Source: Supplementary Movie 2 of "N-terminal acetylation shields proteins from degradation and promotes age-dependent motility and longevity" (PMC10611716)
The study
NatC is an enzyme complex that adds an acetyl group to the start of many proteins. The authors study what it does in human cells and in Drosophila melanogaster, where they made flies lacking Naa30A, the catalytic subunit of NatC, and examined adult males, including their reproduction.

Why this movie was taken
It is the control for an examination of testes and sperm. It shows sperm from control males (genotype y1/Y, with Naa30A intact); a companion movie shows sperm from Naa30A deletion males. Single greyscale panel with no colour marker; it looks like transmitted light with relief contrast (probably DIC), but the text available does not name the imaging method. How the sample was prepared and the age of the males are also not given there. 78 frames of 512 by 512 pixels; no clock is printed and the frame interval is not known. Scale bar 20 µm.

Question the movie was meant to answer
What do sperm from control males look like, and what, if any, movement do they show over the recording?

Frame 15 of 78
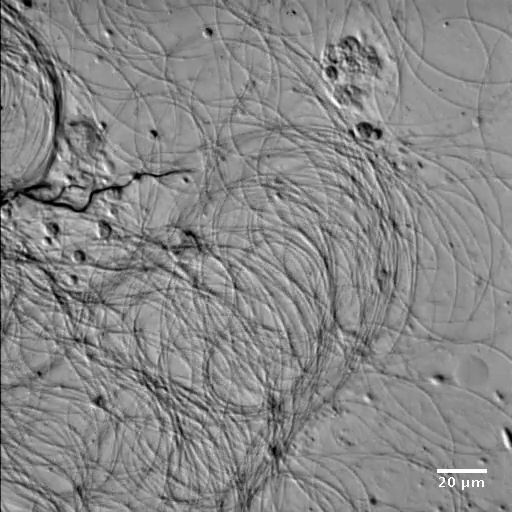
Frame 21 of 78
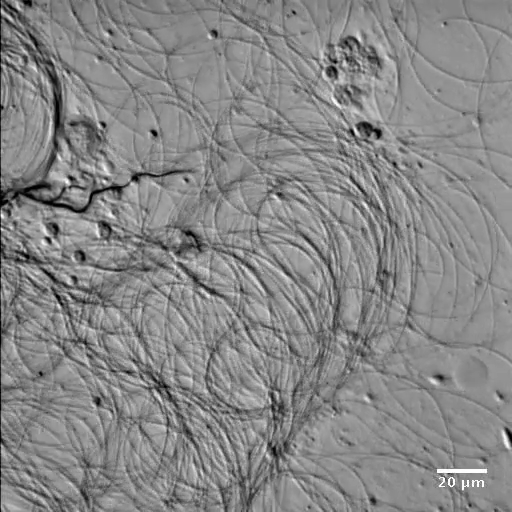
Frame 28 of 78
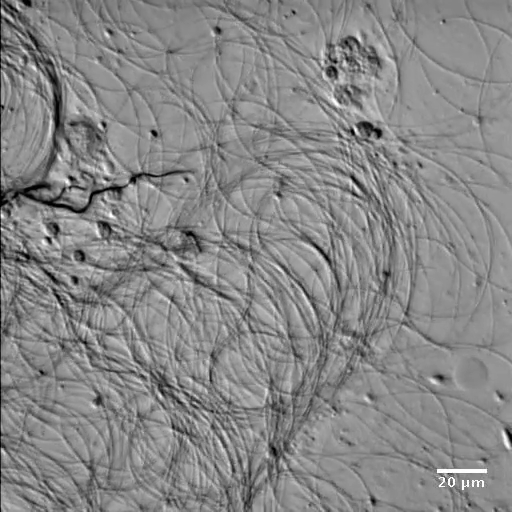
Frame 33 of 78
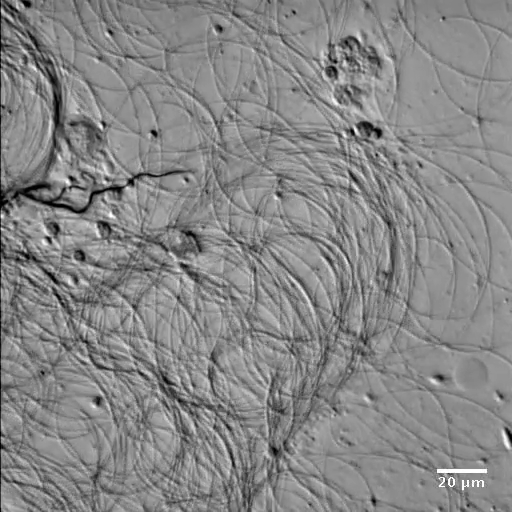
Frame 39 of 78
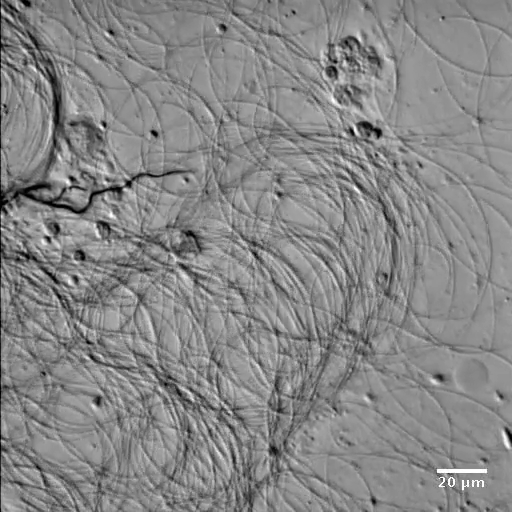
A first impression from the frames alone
The oval loop dissolves, then a similar loop re-forms at almost the same site. Seen: an oval about 30 µm across is clear from about frames 12 to 31, largely gone by 39 to 45, and another of similar size, with its edge nearest the lower-border strand in nearly the same place, builds from about frame 50 and becomes a nest of rounded loops by 57 to 75. The notes read the first oval as a chance overlap. Inference: its return at one site suggests a lasting template, such as fixed contacts or a local circulation centre that successive tails are fed around. One loop that leaves and re-enters focus is the alternative.

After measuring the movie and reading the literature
Sperm-tail loop frays, then similar arc returns
Among crowded fruit-fly sperm tails, one rounded outline frays and a curved edge comes back about 3 µm away; this is one event in one movie, picked out by eye, and the tests we could run show neither a rotating centre nor a fixed anchor behind it.

Fruit-fly sperm are mostly tail, and in this control recording many curved tails cross one another. The first reader saw an oval fade and a similar oval return at one site, and suggested a lasting template such as fixed contacts or a circulation centre.

Tests that could not settle it come first. There is no focal stack, no frame interval and no labelled tail, so focus and tail identity cannot be decided. A test for fixed contacts failed its own control, because it missed a knot that is plainly visible.

What is seen is one event in one movie. The first outline is about 34 µm across and in frames 19 to 31 is the best circle of its size in the swirl. Its left edge splits in frames 33 to 39; one strand moves inward and fades. By frame 58 a strong left arc is present again, 8 px (3 µm) farther out. A second closed loop is not shown: ring coverage is no better than in the gap, and the fit wanders after frame 60. Two of the reader's boundaries fall on video refreshes, though refresh frames alone still show the change.

The event is not ordinary in strength. For its left-facing arc, only 1 of 159 other swirl sites, a neighbour with an overlapping ring, and 0 of 400 sites in the Naa30A-deletion movie do as well. It was picked by eye, so this rank is not a significance test, but it counts against calling the site typical. Weaker returns occur at 3 of 27 early-arc sites in the swirl and 7 of 52 in the other movie. Return at the same orientation is commoner than at the opposite one, but the perpendicular control is raised too.

A circulating centre is not supported: the visible texture has no net rotation there, while imposed rotations are recovered. Tails sliding along their own length would escape this test. Sharpness in the box does not dip in the gap, although it declines steadily in other regions. A bundle simply moving outward is not excluded.

The best reading, about 65%, is chance overlap in a slowly changing tangle. This is inferred.

The source paper, as far as it could be read, reports only normal sperm mobility; Fig. 6 and Supplementary Fig. 13 show no sperm tails. Beating without head movement in packed fly sperm and swirls in dense sperm suspensions are known. What remains is a single, selected event of low interest. A focal stack with sparsely labelled tails would decide it.

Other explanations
1. Local template, about 15% (mostly a fixed contact). For: the strong return; a dark knot near (272,405) lies at the lower right of both outlines and a faint left arc persists in the time-median image. Against: mean circulation about the centre is -0.005 ± 0.017 px per frame, and 76% of 25 random centres have at least as much; the same method recovers imposed 1 and 2 degree rotations (0.70 against 0.66 px expected, 1.40 against 1.33). It cannot see tails sliding along their own length, so tails fed around the loop are not excluded. Contact test: recurrent sites are not nearer static knots (median 32 px against 11 px, p=0.20, 3 against 24 sites), but the detector puts the nearest knot 37 px from the target ring although a knot is visible there, so it fails its own control and does not count.

2. One loop leaving and re-entering focus, about 7%. No focal stack, so not testable directly. Against: the edge splits into separate strands; target-box sharpness does not dip in the gap (refresh frames: 9.44 at 30, 9.88 at 40, 8.84 at 50, 9.42 at 60). For: sharpness does fall elsewhere, upper right 4.36 to 2.41 and lower left 9.03 to 7.34, so slow focus or content change is present.

3. One bundle that only moves outward, about 10%. A ridge runs from radius 43 to 51 px in one sector, but its weakest link, 1.06, is ordinary (random median 1.01) and neighbouring sectors are 0.17-0.77.

4. Compression alone, about 3%: refresh frames alone show the change.

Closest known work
Nearest in fly sperm: PMC9915733 (passages read). Tails beat after the seminal vesicle is torn open; inside it heads mostly stop while flagella beat, perhaps from dense packing. Same: crowded beating tails with little net swimming. Left as new: shape and return of loops.
Nearest in collective pattern: PMC5908526 (passages read). Simulated sperm suspensions form waves, swirls and vortices, as in concentrated ram sperm; its text also cites sperm vortices near planar boundaries. Same: swirls in dense sperm are known. Differs: simulated swimmers; no measurement of loops returning to one site in the passages read.
PMC3098850 (passages read) and PMC12059139 (passages read): beat frequency around released Drosophila sperm masses; no loop geometry in the passages.
Searches returned no title or opening on recurrent loops in Drosophila sperm. What is left as new is a one-event description.

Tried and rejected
The first circle score compared a box maximum with single points; discarded. The fixed recurrence rule in a check rejected the target for the left and lower-left arcs (and three other orientations) and accepted it for upper-left and two others; it depends on threshold. My first draft called the site ordinary; the matched ranking contradicts this and the claim was narrowed. The ranking uses even orientations for other sites, so the left-facing result is the fair one; for upper-left, 2 of 390 control and 1 of 400 mutant sites match. The knot test failed its own control. The ridge-continuity test was uninformative. Flow was tested only for visible texture; rotations below 1 degree were not used as controls. No speed can be given because the frame interval is unknown.

